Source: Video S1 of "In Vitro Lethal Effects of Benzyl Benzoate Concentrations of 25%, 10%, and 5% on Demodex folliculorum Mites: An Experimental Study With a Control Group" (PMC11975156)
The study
The authors take waste skin samples from rosacea patients, place live Demodex folliculorum mites between slide and coverslip, and inject 5%, 10% or 25% benzyl benzoate, or immersion oil as control, with an insulin injector. They then follow each mite's body and limb movements over time. Only mites moving both body and limbs at the start were included.

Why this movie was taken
It illustrates the design of the study (overlaid text reads "Desing of the study"). It is a hand-held, portrait-format recording of the room. The first frame shows a hand holding a white dropper bottle labelled "%10 BENZYL BENZOATE", with a wall-mounted LCD screen behind; the last shows the screen. The screen carries the digital microscope image of a mite. No fluorescent marker is described. No clock or scale bar is visible in these two frames; the playback speed is not stated. It is unsure whether the mite shown has received the 10% solution, another one, or none yet.

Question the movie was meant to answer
How are the mites viewed and followed, and what movement, if any, does the mite on the screen show?

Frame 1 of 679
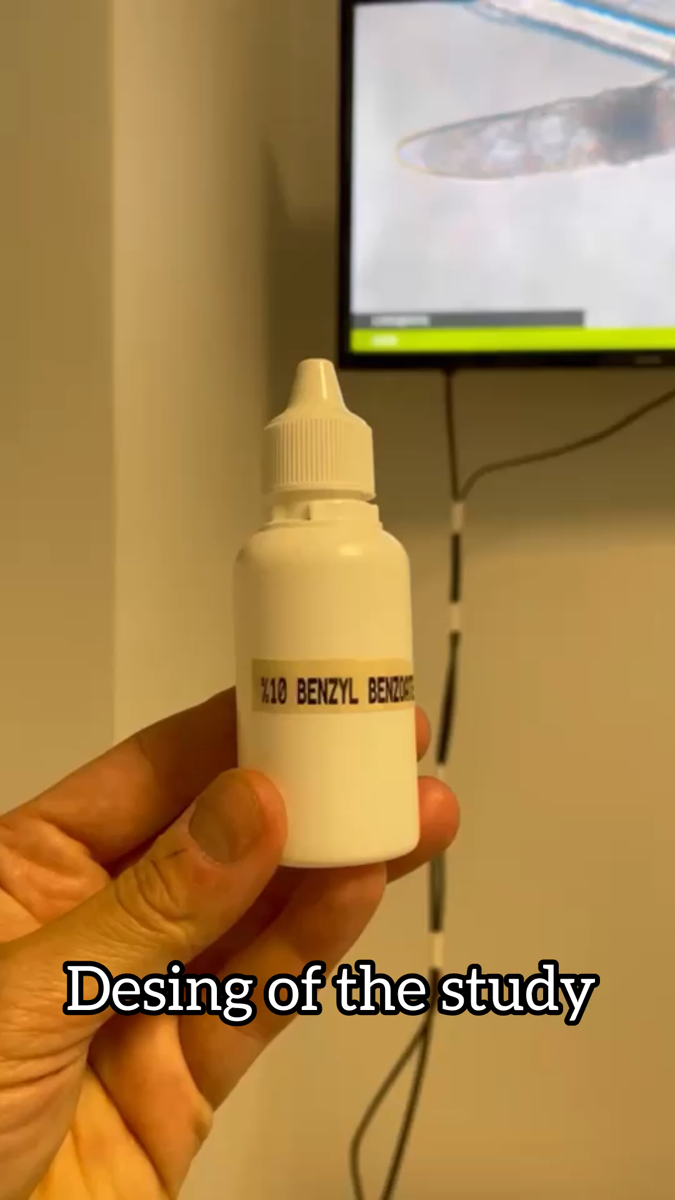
The system is a live *Demodex folliculorum*, a mite that normally lies head-down in the human hair follicle and feeds on epithelial cell contents and probably sebum. Its front part carries the mouthparts and four pairs of stubby legs. In this species each leg has three movable segments, each worked by a single large muscle cell [PMC9218549]. Behind the legs, a long, flexible, finely ringed opisthosoma holds very large digestive cells in place of a proper midgut [PMC9218549], and a thin cuticle separates the tissues from the medium.

Removed from skin and held under a coverslip, the mite keeps moving only while its nerves and muscles work, so the experiment uses leg and body movement as a sign of life. Benzyl benzoate, an oily ester, probably crosses the cuticle and is considered neurotoxic to parasites [PMC9502479], though its exact target in mites is not settled. Immersion oil controls for being mounted in oil.

Here the unstained mite is visible only in part on the wall screen. Its smooth, tapering end is probably the tail of the opisthosoma, with granular contents and a darker mass further in, perhaps stored digestive material. The outline looks intact, but the legs are out of view, and one frame cannot show movement. The 10% bottle in hand identifies a test solution, not whether this mite has received it.

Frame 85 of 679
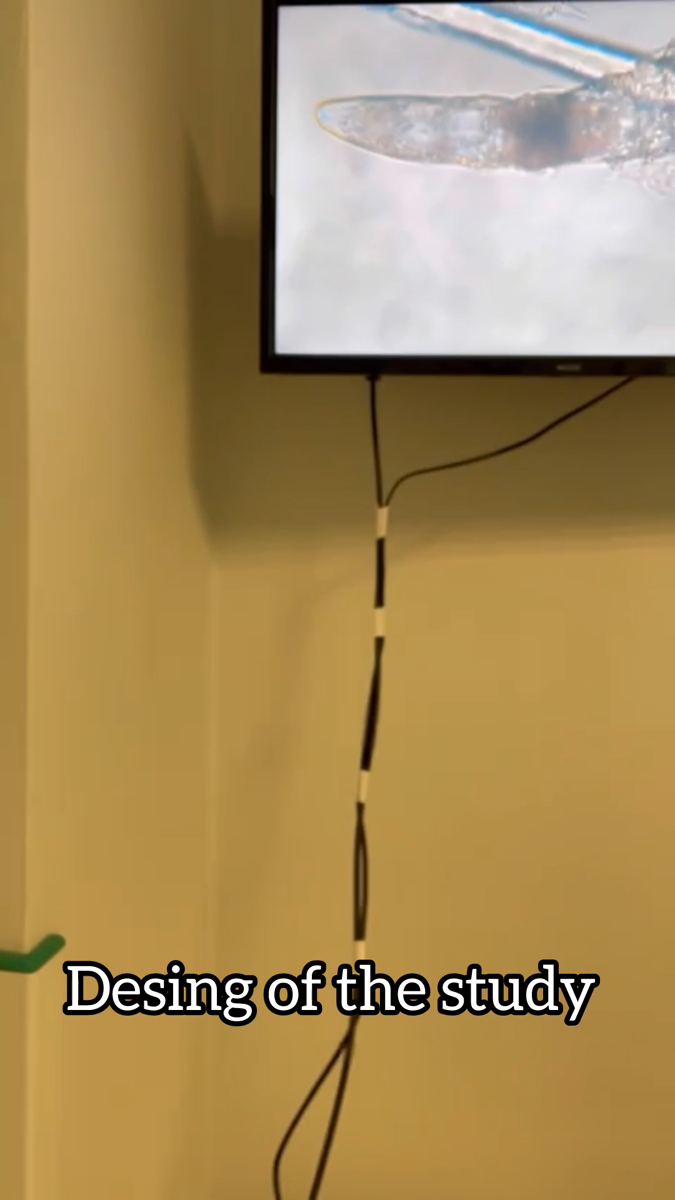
The mite is moving: the free tail end of its opisthosoma swings through roughly ten degrees. At first the body slopes away from the neighbouring shaft, probably a hair. In the later part of the interval, the tail tip rises toward that shaft, while the shaft holds nearly the same place and angle. A shift of the slide or of the hand-held camera would have carried the shaft along, so the mite itself moved.

The opisthosoma has no legs, so it is probably bent by body-wall muscles working against its fluid-filled interior, or levered from the front by the legs. Local flow under the coverslip could also push a free tail. The granular front coming into view is probably the leg-bearing podosoma, which may be held against the shaft while the tail swings. It is still cut off and blurred, so limb movement cannot be judged. The outline stays intact, and no dosing is shown, so this movement says nothing yet about benzyl benzoate.

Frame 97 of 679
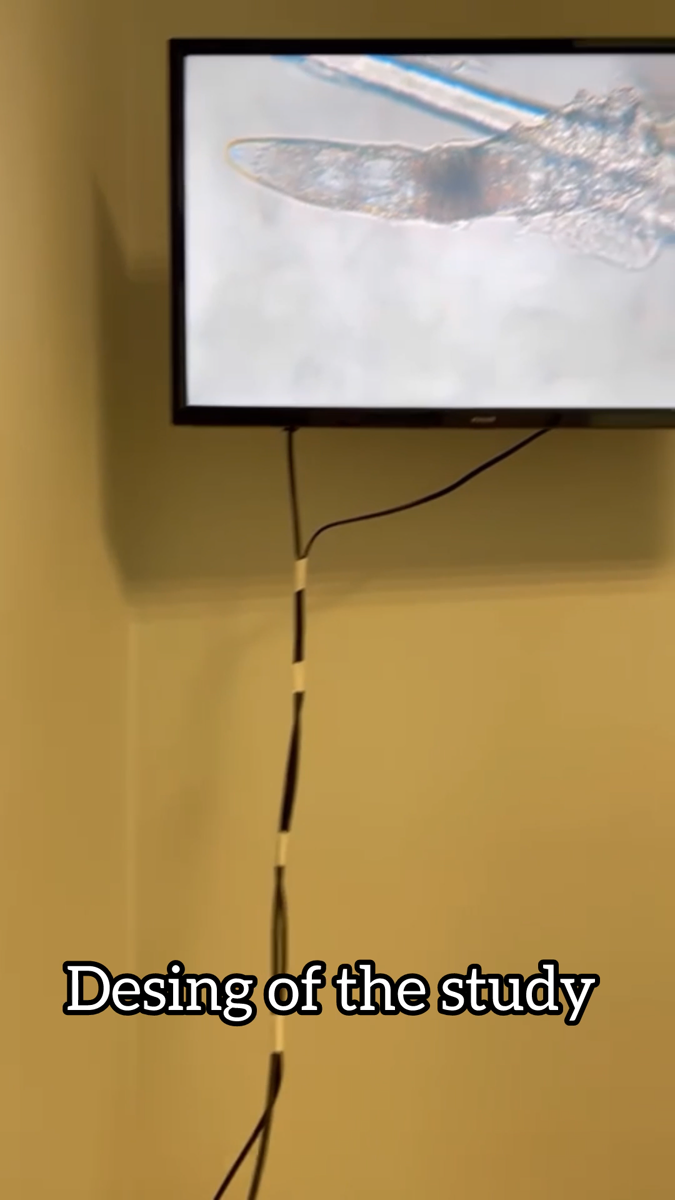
The mite continues the same stroke: its tail keeps rising toward the neighbouring shaft, steadily rather than in a jerk, and has not yet swung back. The dark mass in its body barely shifts relative to the shaft while the tip climbs, so the opisthosoma is hinging near that region. The shaft-facing outline becomes slightly hollow there, as expected if the body is flexing.

Muscles on the shaft-facing side are probably shortening while the fluid-filled interior keeps the tail firm, its taper little changed. A slow, smooth bend fits this better than a passing current, although gentle flow on the free tail is not ruled out.

More of the front is now in view. It widens into a granular region with small lobes along its edge, lying against the shaft: probably the podosoma, with the lobes as leg tips. The camera is still moving and refocusing, so no leg stroke can be scored, only body movement.

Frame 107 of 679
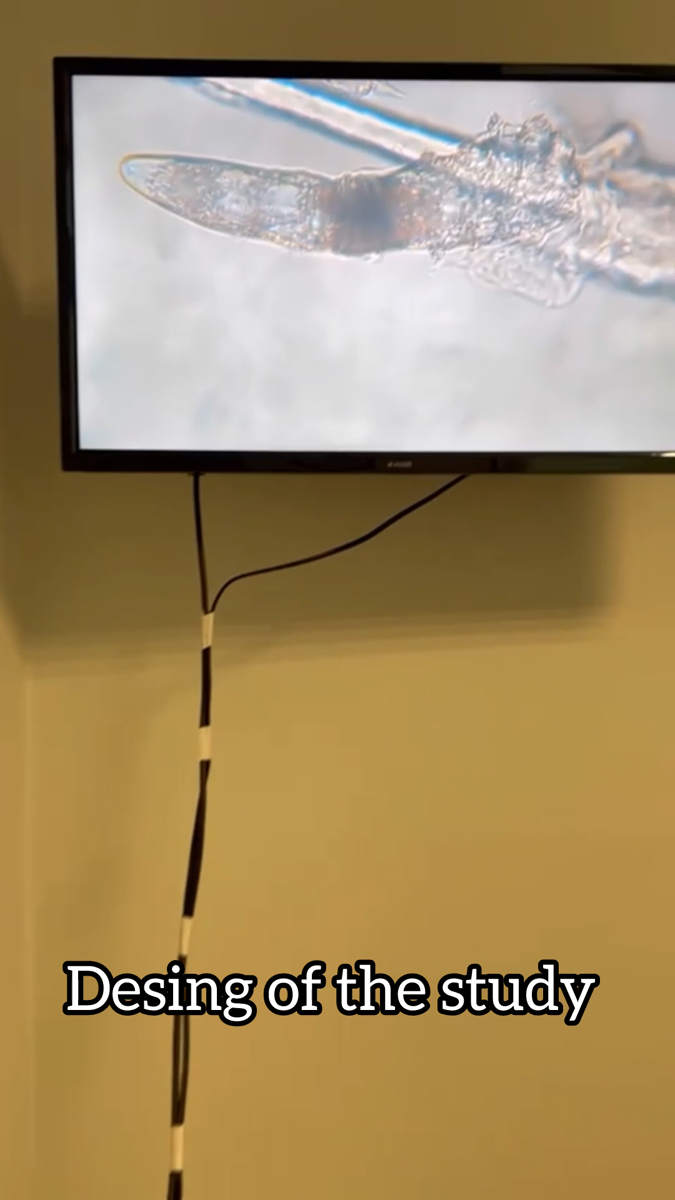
The mite is still bending its opisthosoma toward the shaft at much the same steady pace, by about three more degrees, with no pause or return swing yet. The neighbouring shaft serves as the reference, so the turning of the hand-held view does not account for this.

The flexure is now clearer at the dark mass, which hardly moves while the tail tip climbs. The shaft-facing outline dips just behind it, and fine creases run across the margin there, as expected if the ringed cuticle folds on the shortening side. Muscles there are probably contracting against internal fluid pressure.

The front now comes into focus as the podosoma rather than loose debris: two pointed stubs stand up on its shaft-side margin, and further stubs sit on both margins just ahead of the dark mass. Their size, spacing and pointed ends fit the short, clawed legs of *Demodex*. Focus is sharpening over this interval, so a change in a stub cannot yet be scored as a stroke.

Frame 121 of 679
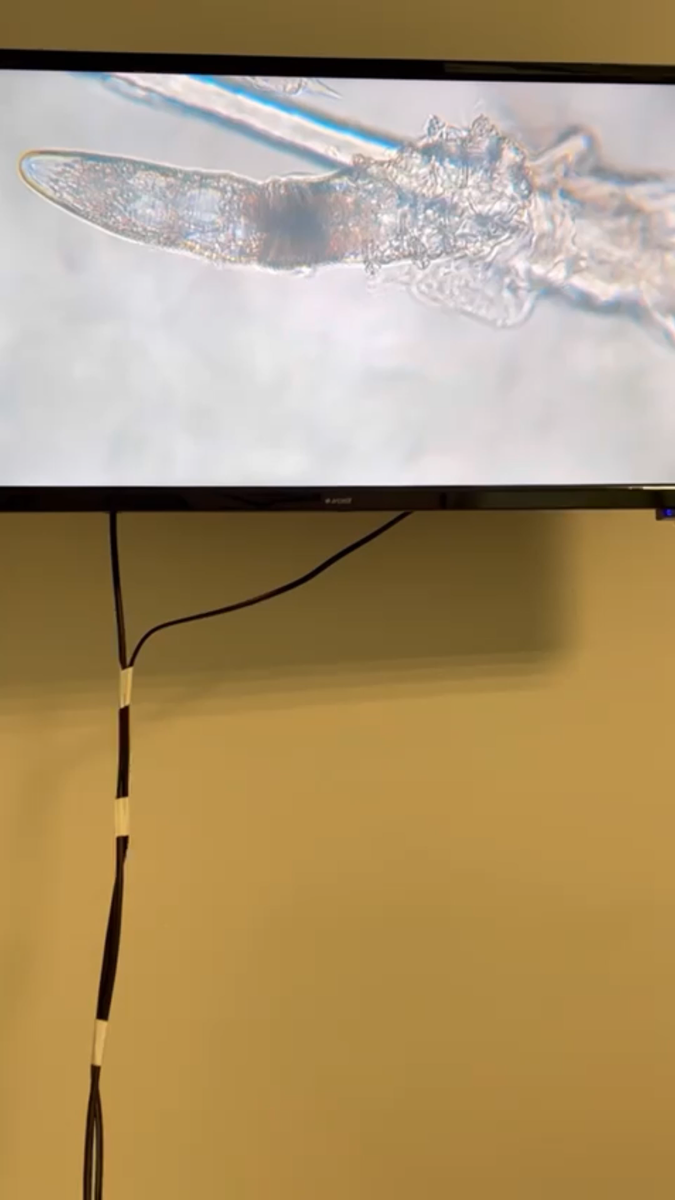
The mite finishes its swing and begins to hold the bend. The tail rises about two more degrees toward the neighbouring shaft in the first half of the interval, then stops without swinging back.

The creases at the shaft-facing margin now fan into the dark mass, probably pleats in the ringed cuticle at the bend, although sharper viewing may have revealed them. Sustained muscle contraction could hold this pose. A relaxed, stiff body would look the same, so a short pause shows neither paralysis nor a drug effect.

The podosoma keeps its place while its legs stand out as stubs: two forward on the shaft side, and two on the opposite margin. On the shaft side the hindmost stub, just ahead of the dark mass, begins to emerge over the edge of the shaft. This could be the start of a leg stroke, though the sharpening view may help reveal it.

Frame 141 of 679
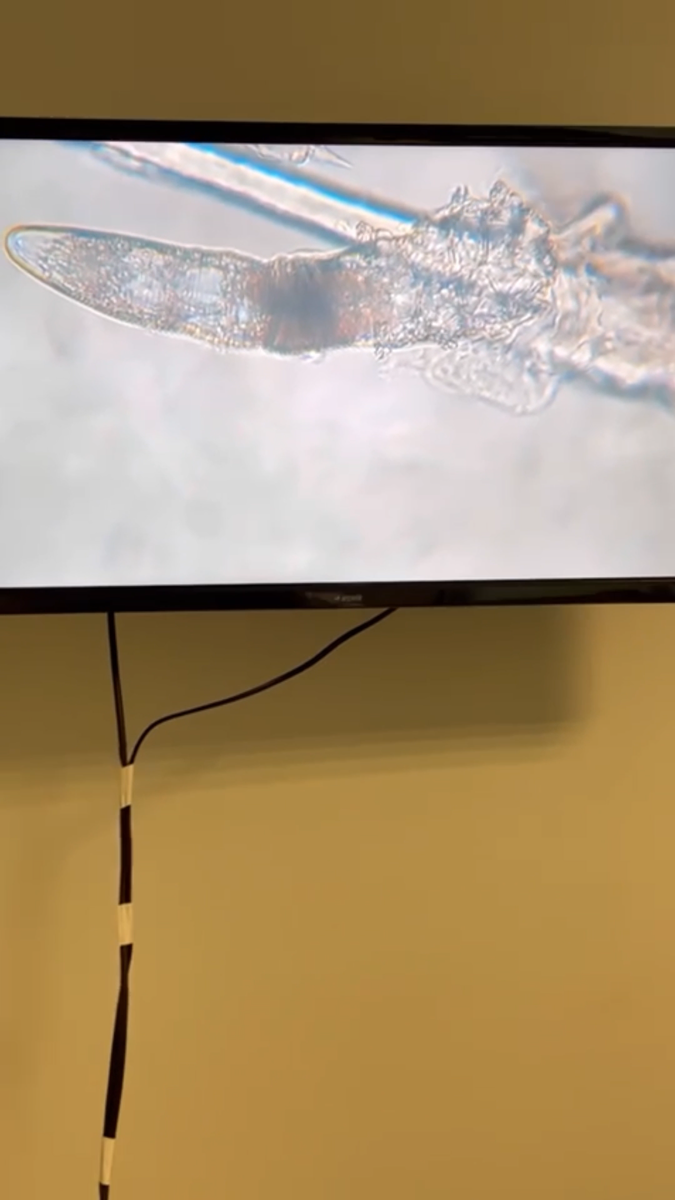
The mite holds its body still while it moves its legs. The tail stays at the same angle to the neighbouring shaft, within a fraction of a degree, and the shaft-facing dip behind the dark mass neither deepens nor opens.

On the podosoma, the hindmost leg on the shaft side reaches out until its tip lies over the shaft. At the same time the nearer of the two forward stubs narrows and the other leans over. The shaft edge stays equally sharp and in place, so this is limb movement rather than focus. In a follicle such reaches would press the claws against the wall.

The opisthosoma is neither relaxing back nor lengthening. Steady tone in the body-wall muscles, cuticle stiffness or the grip of the legs could keep it flexed. The unchanged taper and smooth outline suggest the cuticle is still intact, and the dark mass shows no clear shift along the body. With legs working, this hold is a rest of the body and not immobilisation of the mite.

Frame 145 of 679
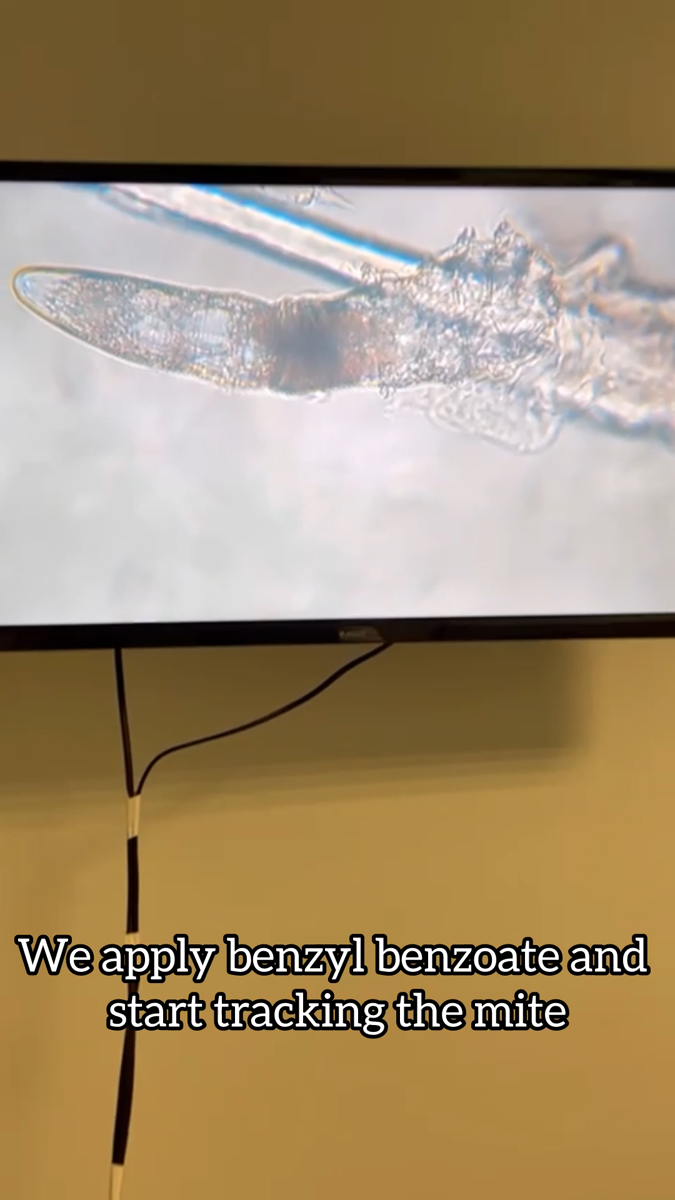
The mite makes no new stroke: its opisthosoma stays bent at the dark mass, with the tail at the same angle to the neighbouring shaft. Mite and shaft shift together with the wall screen, so that shift is camera movement.

A caption now says benzyl benzoate is applied and tracking starts, which makes exposure of this mite more likely. It gives neither the concentration nor the moment of injection. Liquid entering under the coverslip would probably push the free tail or loose debris, and neither moves against the shaft here, so no injection can be seen in this interval. The earlier swing may therefore have come before or after dosing.

If the ester is already present, it would still have to cross the cuticle and reach nerves or muscles before movement failed. The intact outline shows no such failure yet. The hindmost shaft-side leg stays extended over the shaft, as it was left by its last reach.

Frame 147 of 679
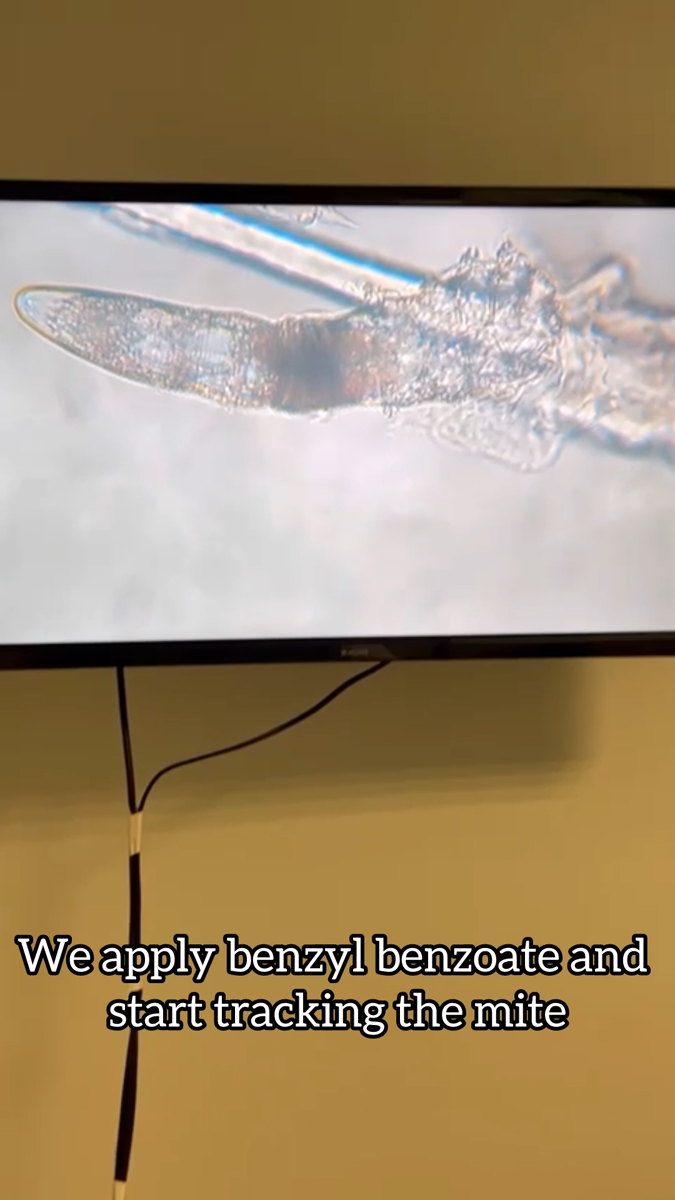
The mite does not visibly move: its opisthosoma keeps the same bend at the dark mass, and its tail keeps the same angle and gap to the neighbouring shaft. Mite and shaft shift together with the wall screen, so the displacement belongs to the hand-held camera.

Two frames are probably too brief to reveal a slow stroke like the earlier swing, so this stillness tells us nothing about whether the nerves and muscles still work, or whether benzyl benzoate has reached them. The creases at the hinge and the smooth tail outline are also unchanged, so the cuticle shows no sign of collapse or swelling. The legs keep their poses too: the hindmost shaft-side one stays extended, and the two forward stubs stand where they were.

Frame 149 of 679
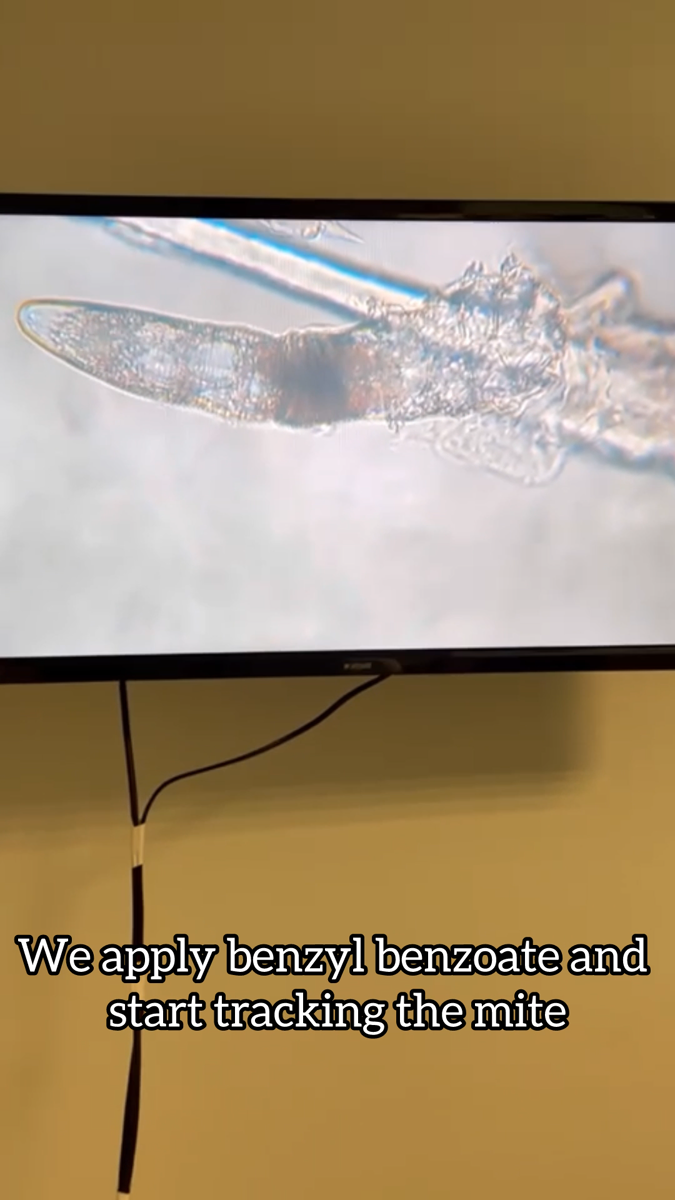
The mite makes no visible movement: its opisthosoma stays flexed at the dark mass, and the tail keeps its angle and gap to the neighbouring shaft. Mite and shaft shift together with the wall screen, so the displacement again comes from the hand-held camera.

Inside the opisthosoma, two paler patches behind the dark mass keep their spacing from it, so no wave of contraction or movement of contents can be seen passing along the body. Fine parallel lines across these patches are probably the rings of the cuticle seen over clearer contents. They remain evenly spaced, giving no sign of local stretching or shortening.

Such a short interval cannot separate a resting mite from one whose muscles are failing, so it adds no evidence of a benzyl benzoate effect. The leg stubs on the podosoma hold their poses, with the hindmost shaft-side leg still extended.

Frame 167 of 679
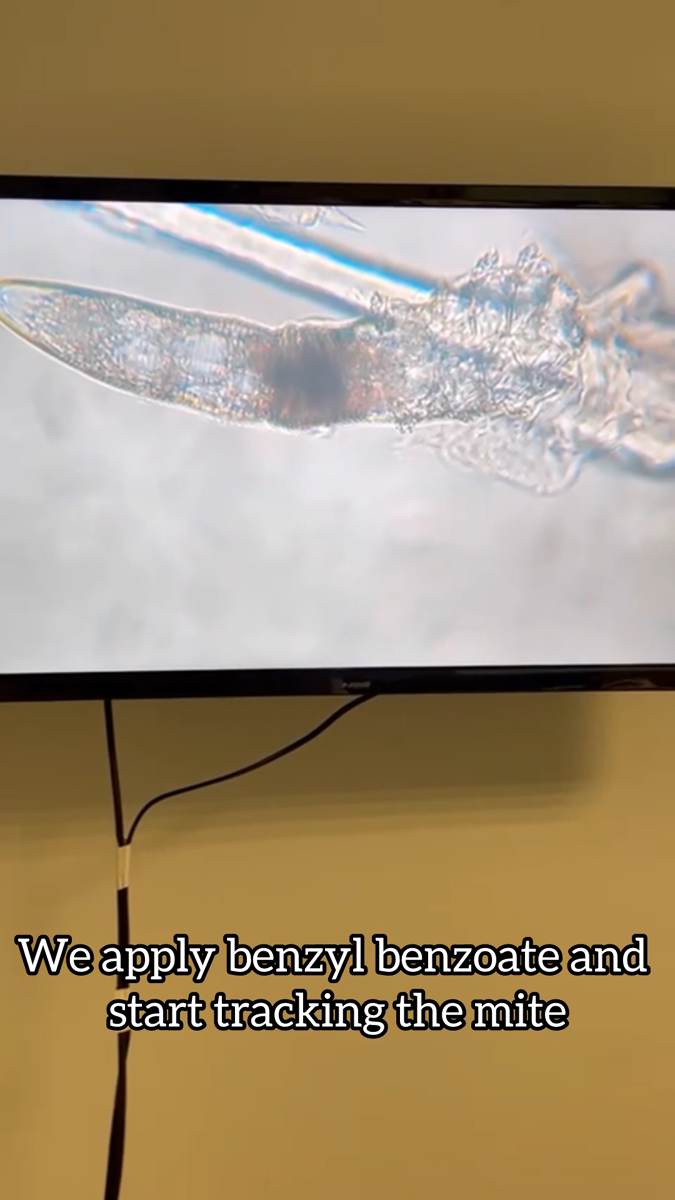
The mite resumes bending its opisthosoma after the pause. The tail tilts slowly toward the neighbouring shaft by about two degrees over the interval. The shaft is the reference here, so camera movement and the slightly larger view do not account for it.

The dark mass shifts far less than the tail, so the opisthosoma flexes near the same place without clear lengthening. Shaft-side muscles probably shorten again against the internal fluid. If so, the earlier hold was a rest between strokes rather than paralysis. A push from injected liquid remains possible, though no loose debris is seen to stream past.

The hindmost shaft-side leg stays extended over the shaft throughout, so it may be steadying or levering the front as the tail rises. The nearer of the two forward stubs broadens again. The caption places this in the tracking period, so movement may persist after exposure, but the dosing moment is still unseen.

